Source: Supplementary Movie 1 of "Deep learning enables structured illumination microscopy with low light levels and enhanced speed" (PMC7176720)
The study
SIM normally computes one super-resolution image from 15 raw images taken with patterned light at 3 angles and 5 phases. The authors train neural networks (U-Nets) on fixed-cell images and test them as another way to reconstruct images from raw SIM data.

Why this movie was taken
To apply the trained networks to living cells under normal light (10% of the 561 nm laser, 100 ms exposure). The cells are COS-7 expressing a fluorescent microtubule-associated protein (EMTB; by the laser used, probably EMTB-3xmCherry), which marks microtubules. The same field is shown four ways: average of the 15 raw images (top left), conventional SIM reconstruction, labelled "Ground truth" (top right), U-Net-SIM15, using all 15 raw images (bottom left), and U-Net-SIM3, using only three (bottom right). Colour, dark purple to pale yellow, appears to show intensity only. The clock runs from 00:00:00 to 00:30:00, read as 30 min, so 121 frames about 15 s apart. Scale bar 1 µm.

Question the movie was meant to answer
How do microtubules in a living cell appear and change over time, and how do the four views of them compare?

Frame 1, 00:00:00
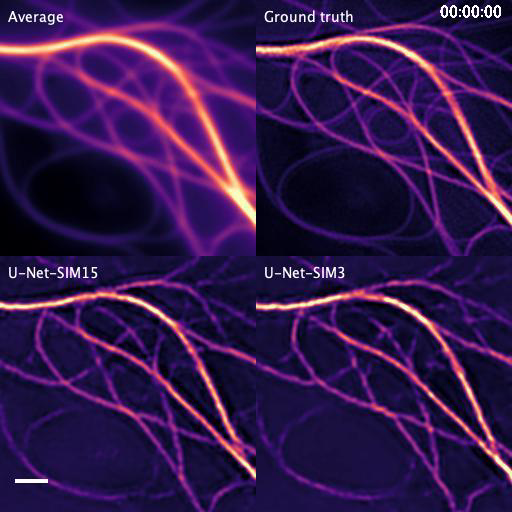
Microtubules, hollow tubes of tubulin about 25 nm wide, serve this COS-7 cell as scaffold and as tracks for kinesin and dynein. Fluorescent EMTB, the microtubule-binding domain of ensconsin (MAP7), binds along their walls, so it reports polymer wherever it lies but not polarity or growing tips. In other cells, microtubule ends switch between growth and rapid shrinkage, while motors and actin flow slide and bend the shafts. The movie asks how much of this can be followed. Growing ends often cover 1 to 3 µm in 15 s, so some may cross much of this roughly 8 µm field between frames.

At the start the cell holds a dense, intact network. Two strongly labelled strands converge into one, probably bundles of several microtubules, and weaker, probably single ones cross between them. Many are sharply curved, including a loop about 4 µm across and a ring just over 1 µm. Microtubules are too stiff for heat alone to bend them this far, so the cell has probably buckled or confined them; high EMTB levels may also promote bundling and stability.

SIM separates crossings that blur in the average. Both networks recover the main strands, but fragment or lose the small ring and part of the large loop, especially U-Net-SIM3, so gaps there are not microtubule ends.

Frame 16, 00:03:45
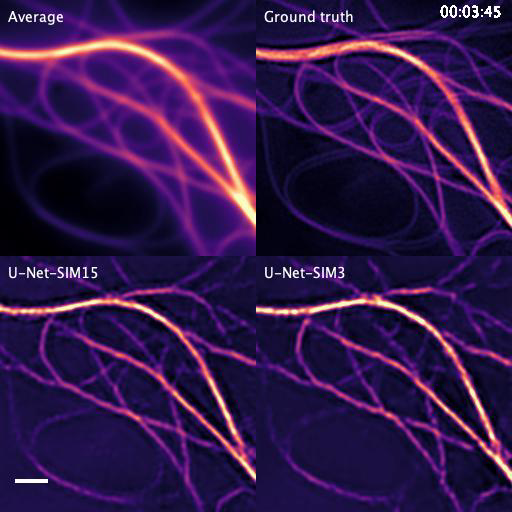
Most of the network keeps its layout for nearly four minutes: the thick strands still converge, and the large loop and small ring persist. The ring's curve does not visibly straighten, which fits microtubules held by their surroundings or stabilised by EMTB. Strands, crossings and ring have moved together by about 0.2 µm, so this is cell movement or stage drift rather than motors sliding individual microtubules.

On the sparse side, microtubules that shared a path are coming apart. Next to the mid-sized loop below the thick strand's far end, two thin filaments at first ran as one stronger line. They now form two weaker lines about 0.3 µm apart, because the outer part of one has swung toward the thick strand. The thin arc beside them persists, so nothing here has depolymerised. A sideways pull or flow on the outer part is probable, since the inner part stays in place. The large loop has also begun to flatten, its width falling from about 3.1 to 2.9 µm, so its lower side is moving more than drift explains.

The doubled outlines in SIM, along the loop and the thick strand, come and go and probably reflect movement between raw images, not bundles splitting. The changing fragments in U-Net-SIM3 where SIM shows continuous filaments are likewise not growth or shrinkage.

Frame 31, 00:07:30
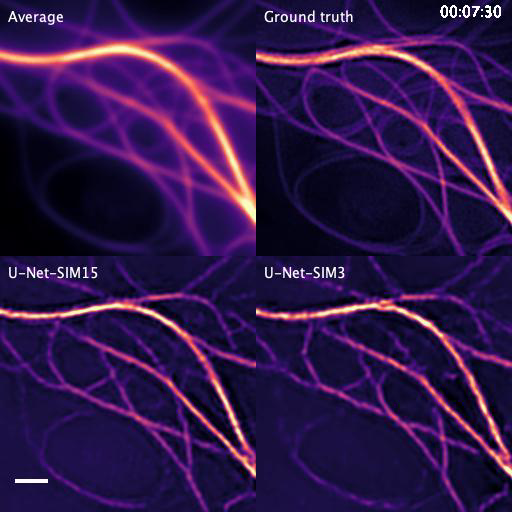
The microtubule network is still turning over very little. Both thick strands, the crossings between them, the large loop and the small ring have now lasted seven and a half minutes, and I see no clear growth or loss of an end. In many interphase cells, dynamic microtubules last only about 5 to 10 minutes, so this persistence fits polymer that is stabilised, perhaps by EMTB. It is not proof, because ends outside the field could be growing and shrinking while the shafts here stay intact.

The network has moved about another 0.2 µm, gradually and roughly toward where the strands meet. Strands and ring travel together and the large loop barely changes width, which again favours whole-cell movement or stage drift over motors pulling on single microtubules. One thin filament does not follow: on the sparse side, the microtubule outside the large loop has come about 0.1 to 0.2 µm closer to it beyond the shared shift, so something also moves single filaments there.

In U-Net-SIM3, a link between the strands strengthens and then fades, and more of the ring's side appears. The SIM view shows no matching assembly or loss, so these are probably changes in reconstruction.

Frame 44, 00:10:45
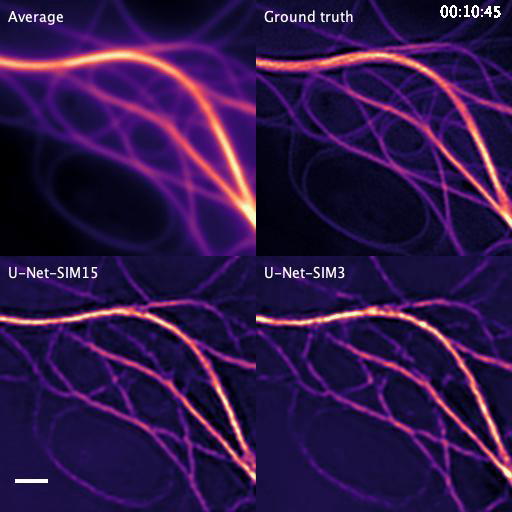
Part of the network is now deforming, not just drifting. On the sparse side, the large loop flattens: its lower side has moved toward the strands, cutting its width from about 2.9 to 2.5 µm, while the thick strands, crossings and ring share only a 0.16 µm shift. The thin microtubule outside the loop has moved inward too, by about 0.25 µm beyond that shift, and its upper part jumped roughly 0.3 µm within about a minute near the end. Stage drift alone cannot change these spacings. Even that jump is far slower than unloaded kinesin or dynein stepping (often near 1 µm/s), so slow actin flow or local contraction could carry the filaments. Motors working against resistance remain possible: in an epithelial line, microtubule bends depended on dynein and not on myosin (PMC4790857).

Beside it, the filament that separated from its neighbour has swung a further 0.3 µm or so toward the thick strand. The faint, nearly horizontal filament it leaves behind now stands out, so that filament was probably uncovered rather than newly grown, and I see no advancing tip.

Elsewhere, the converging strands and small ring persist beyond ten minutes, which further supports a long-lived, probably stabilised network that bends and shifts more than it turns over.

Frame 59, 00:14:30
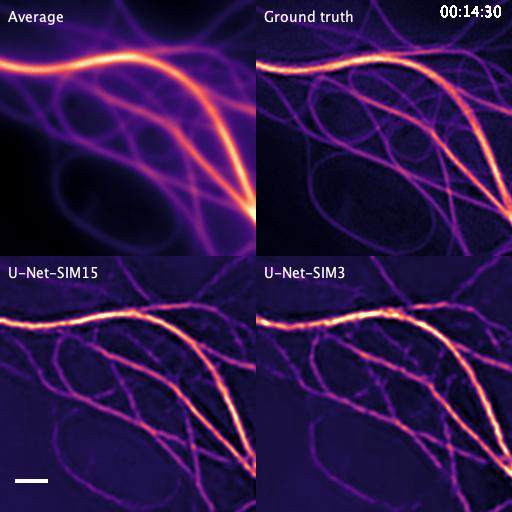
The sideways deformation on the sparse side has continued, bringing the thin outer microtubule up against the large loop. It moved inward by about 0.4 µm relative to the rest of the network, while the loop kept its width of about 2.5 µm. Their gap has closed to about the SIM resolution limit, so along the loop's near side they now look like one filament. The microtubule's upper part still extends beyond the loop, which argues for lateral transport rather than shrinkage. Whether the two are bundled or merely overlap at different depths is unclear.

The faint, nearly horizontal filament has moved about 0.2 µm toward the thick strand, and the one that swung earlier now holds its angle. Thin filaments at this side therefore do not all move at once, which suggests local forces such as actomyosin contraction, margin retraction or motors, none of them labelled. Above the thick strand's far half, a faint filament becomes visible beside its neighbours. Without an advancing tip, it may have separated from them or tilted into focus.

The thick strands and small ring persist with a shared shift of under 0.2 µm, so this polymer is still being rearranged more than replaced. U-Net-SIM3 loses much of the link between strands again, without matching disassembly in SIM.

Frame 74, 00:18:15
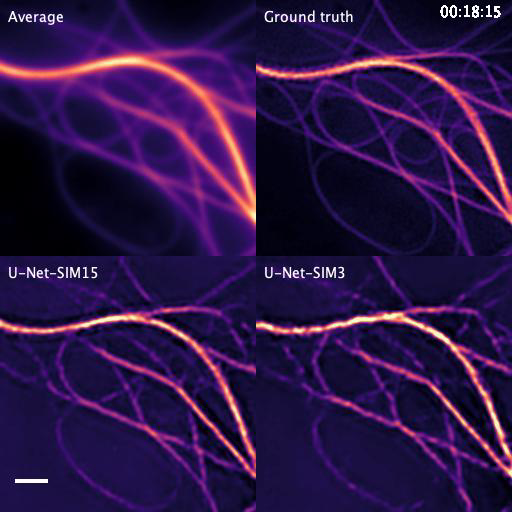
The large loop is flattening again, and the network still changes by bending rather than turnover. The loop's near, lower side moved about 0.15 µm inward while its far side stayed with the strands, so its width fell from about 2.5 to 2.3 µm. The thin outer microtubule stays unresolved from it. Nearly four minutes of moving together makes mechanical coupling more plausible, but passive transport side by side would look the same.

The thick strands, their convergence and the small ring all moved together by about 0.15 µm, so that shift is cell movement or stage drift. Beyond it, the far end of the thick strand sagged only about 0.05 µm, a small bend. Deformation is therefore concentrated in thin filaments, mostly on the sparse side, while bundles, probably stiffer, are carried almost rigidly. A local pull or a retracting margin would fit, though that remains a guess.

Faint filaments above the thick strand's crest become clearer. Without a visible advancing tip, a slight shift in focus or tilting explains this as well as growth. The small ring persists past 18 minutes, strengthening the case for stabilised polymer.

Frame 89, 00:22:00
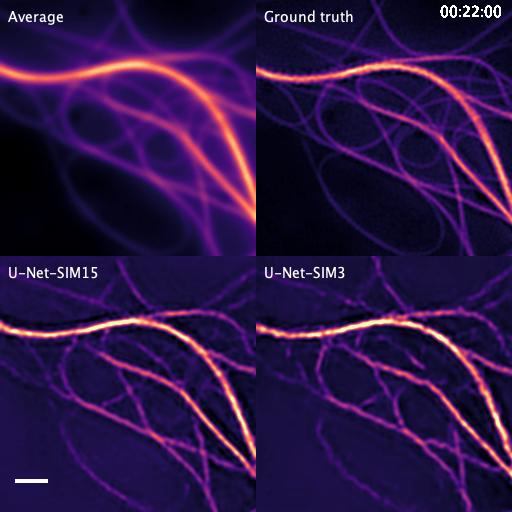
The large loop continues to be squeezed, with no clear gain or loss of polymer. Its lower side moved about 0.2 µm toward the strands beyond the shared shift while its far side did not, so its width fell from about 2.3 to 2.1 µm and the loop now looks more elongated and tilted. The strands, crossings and small ring moved together by about 0.2 µm and keep their spacing, which fits cell movement or stage drift. The strands' meeting point is being carried to the field's edge with them, so it gives no sign of an anchor.

The thin outer microtubule now slants away from the top of the loop while still meeting its near side. Its lower part travelled inward and its upper part hardly did, so any bundling with the loop is local at most. Above the far half of the thick strand, another thin filament has swung about 0.2 µm toward the bundle. Thin filaments thus bend toward bundles that keep their own spacing; local contraction, motors or bundling could each do this, and none is labelled.

Ring and loop remain closed past 22 minutes in SIM, further supporting stabilised polymer. The loop's far side fades in both networks, which is a reconstruction loss rather than shrinkage.

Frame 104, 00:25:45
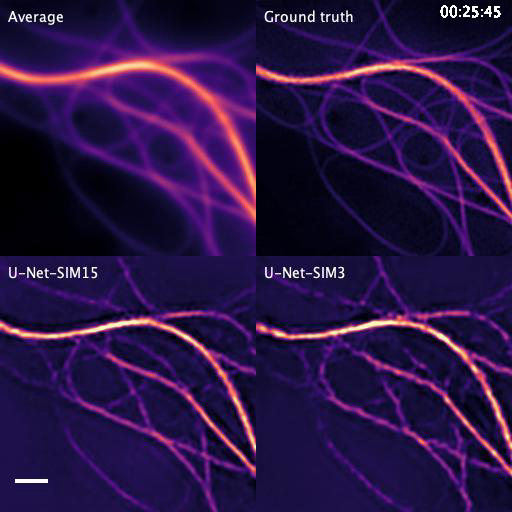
Thin filaments keep swinging while the bundles are only carried along. Above the far shoulder of the thick strand, the outer part of a thin oblique microtubule has dropped about 0.35 to 0.4 µm toward the strand, gradually rather than in one jump and mostly in the second half of the interval. All four views show the new angle, so this is not a reconstruction error. Its inner part, near the strand, moved much less, as if held by a crossing or attachment there. On the sparse side, the filament that swung earlier has moved about another 0.3 µm toward the thick strand. Slow cytoplasmic or actin flow, motors, or a pull on an end outside the field could swing both; replacement by other microtubules seems less likely given the gradual movement.

The strands, crossings and ring share a shift of about 0.14 µm and keep their spacing. The large loop does not keep its shape: its width falls a little further, from about 2.1 to 2.0 µm. Ring and loop remain closed past 25 minutes in SIM, and no clear growing or shrinking end appears. The ring side that weakens in U-Net-SIM3 is intact in SIM, so it has not depolymerised.

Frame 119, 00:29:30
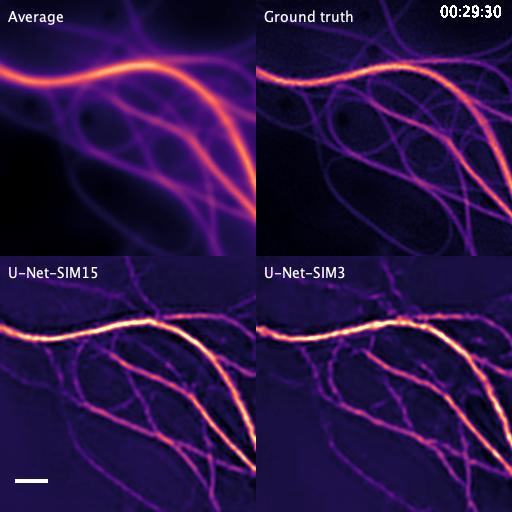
One thin filament now bends away from the bundles, the reverse of the earlier movement. Above the thick strand's far half, the filament that had been settling toward the bundle moves back out by about 0.35 µm and bows over a small dark round spot. The spot itself moves roughly 0.3 to 0.4 µm away from the strand over the same minutes. It is dark in both the average and SIM, so it is probably a vesicle or other organelle that excludes unbound EMTB. It may be pushing the microtubule, or both may be carried together. A second spot comes into view beside the mid-sized loop, where a thin filament below the strand is now bowed and more distinct.

Elsewhere the deformation slows. The large loop narrows by only about 0.05 µm, while strands, ring and loop share a shift of about 0.13 µm that fits drift. The oblique filament above the far shoulder moves another 0.1 µm toward the strand.

Above the crest, one thin oblique branch fades from both networks but remains faintly traceable in SIM, so depolymerisation is not shown. Over nearly 30 minutes, these EMTB-marked microtubules have mostly bent and been transported, consistent with stabilised polymer. SIM is needed to judge whether weak filaments end, cross or persist.

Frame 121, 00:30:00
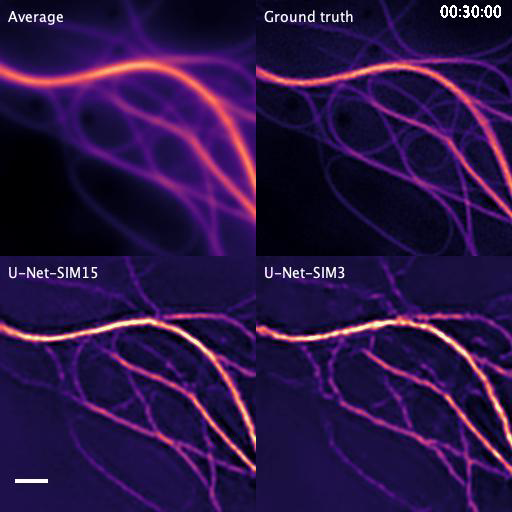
The microtubule network holds still over this last half minute: the strands, the large loop and the small ring keep their positions and shapes, with no clear gain or loss of a filament. The loop had almost stopped narrowing over the preceding minutes, and the shared shift at its usual pace would be only about 0.02 µm here, too little to resolve, so slow movement need not have stopped. Growth is a different matter. In other cells, a growing end often covers 2 to 6 µm in 30 s or more, so new polymer should have been obvious if it was in focus and well labelled.

The movie therefore ends with long-lived, probably stabilised microtubules that mostly bend and shift. Exchange of single microtubules inside the thick bundles would stay hidden, however. The upper near side of the large loop stays faint in U-Net-SIM3, at about half the contrast of SIM, where it remains continuous. That weakness is a reconstruction loss and not depolymerisation.

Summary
Microtubules give this COS-7 cell a stiff scaffold and motor tracks. EMTB binds along their walls, showing polymer but not polarity or growing tips. At 00:00 two thick strands, probably bundles, converge among thin curved filaments, a large loop and a small ring. Over 30 minutes this network was carried and bent far more than it turned over.

Two motions add up. Strands, crossings and ring shift together by about 1.3 µm, agreeing within roughly 0.1 µm, and carry the strands' convergence out of the field; this is cell movement or stage drift. On top of it, thin filaments deform. The large loop narrows from about 3.1 to 1.9 µm and lengthens, fastest from 07:30 to 10:45, slowing by the end. By 14:30 a thin outer microtubule has come up against the loop. Another filament on that side separates from its neighbours and swings about 1 µm toward the thick strand by 25:45, when one above the strand's shoulder also drops. After 25:45 one filament reverses and bows over a small dark spot.

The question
Largely answered for this field. Living microtubules appear as a persistent mesh that shifts and bends (00:00, 07:30, 18:15, 30:00), and no clear growing or shrinking end was found. Sampling alone does not explain this: in the study's low-light movie, at the same scale and 15 s interval, the network rearranges strongly within four minutes and free ends are visible. The average blurs crossings that SIM separates. Both networks sharpen and follow the strong strands, but break or lose weak filaments, U-Net-SIM3 more so: compare the ring at 00:00 and the loop at 25:45 and 30:00. The label dims in the average and SIM, probably by photobleaching, while network strands stay bright, so their brightness should not be read as EMTB amount. SIM is itself a reconstruction, so it is a reference, not independent truth.

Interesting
This network is unusually persistent, and the ring, just over 1 µm wide, survives 30 minutes at a curvature that heat alone would not produce. EMTB can stabilise microtubules against drugs in cells (PMC5778756), and the same domain bundles them in vitro (PMC10908866). Yet the low-light network, probably carrying the same label, rearranges, so label alone may not explain it. EMTB level, cell state, or light stress (10% laser and 100 ms here, 1% and 5 ms there) could differ. I am confident of the persistence, unsure of the cause. Imaging one cell at both doses, varying EMTB level, EB3 to mark growing ends, and staining for acetylated tubulin would test this.

Thin filaments mostly fold toward bundles that keep their spacing. Local contraction, margin retraction, bundling or motors could do this; in an epithelial line, bends depended on dynein rather than myosin (PMC4790857). I am sure of the deformation, but its cause is a guess. Actin and membrane labels, with myosin and dynein inhibited separately, would test it.

Small dark round spots lie between filaments in both average and SIM. One sits inside the mid-sized loop from the first minutes, fades near 17:00 and is darker by 22:00; another moves as a filament bows over it after 25:45. They could be vesicles excluding unbound EMTB, perhaps pushing or confining microtubules. My confidence is moderate that they are real, low on identity. Endolysosomal labels and z-stacks would test this.

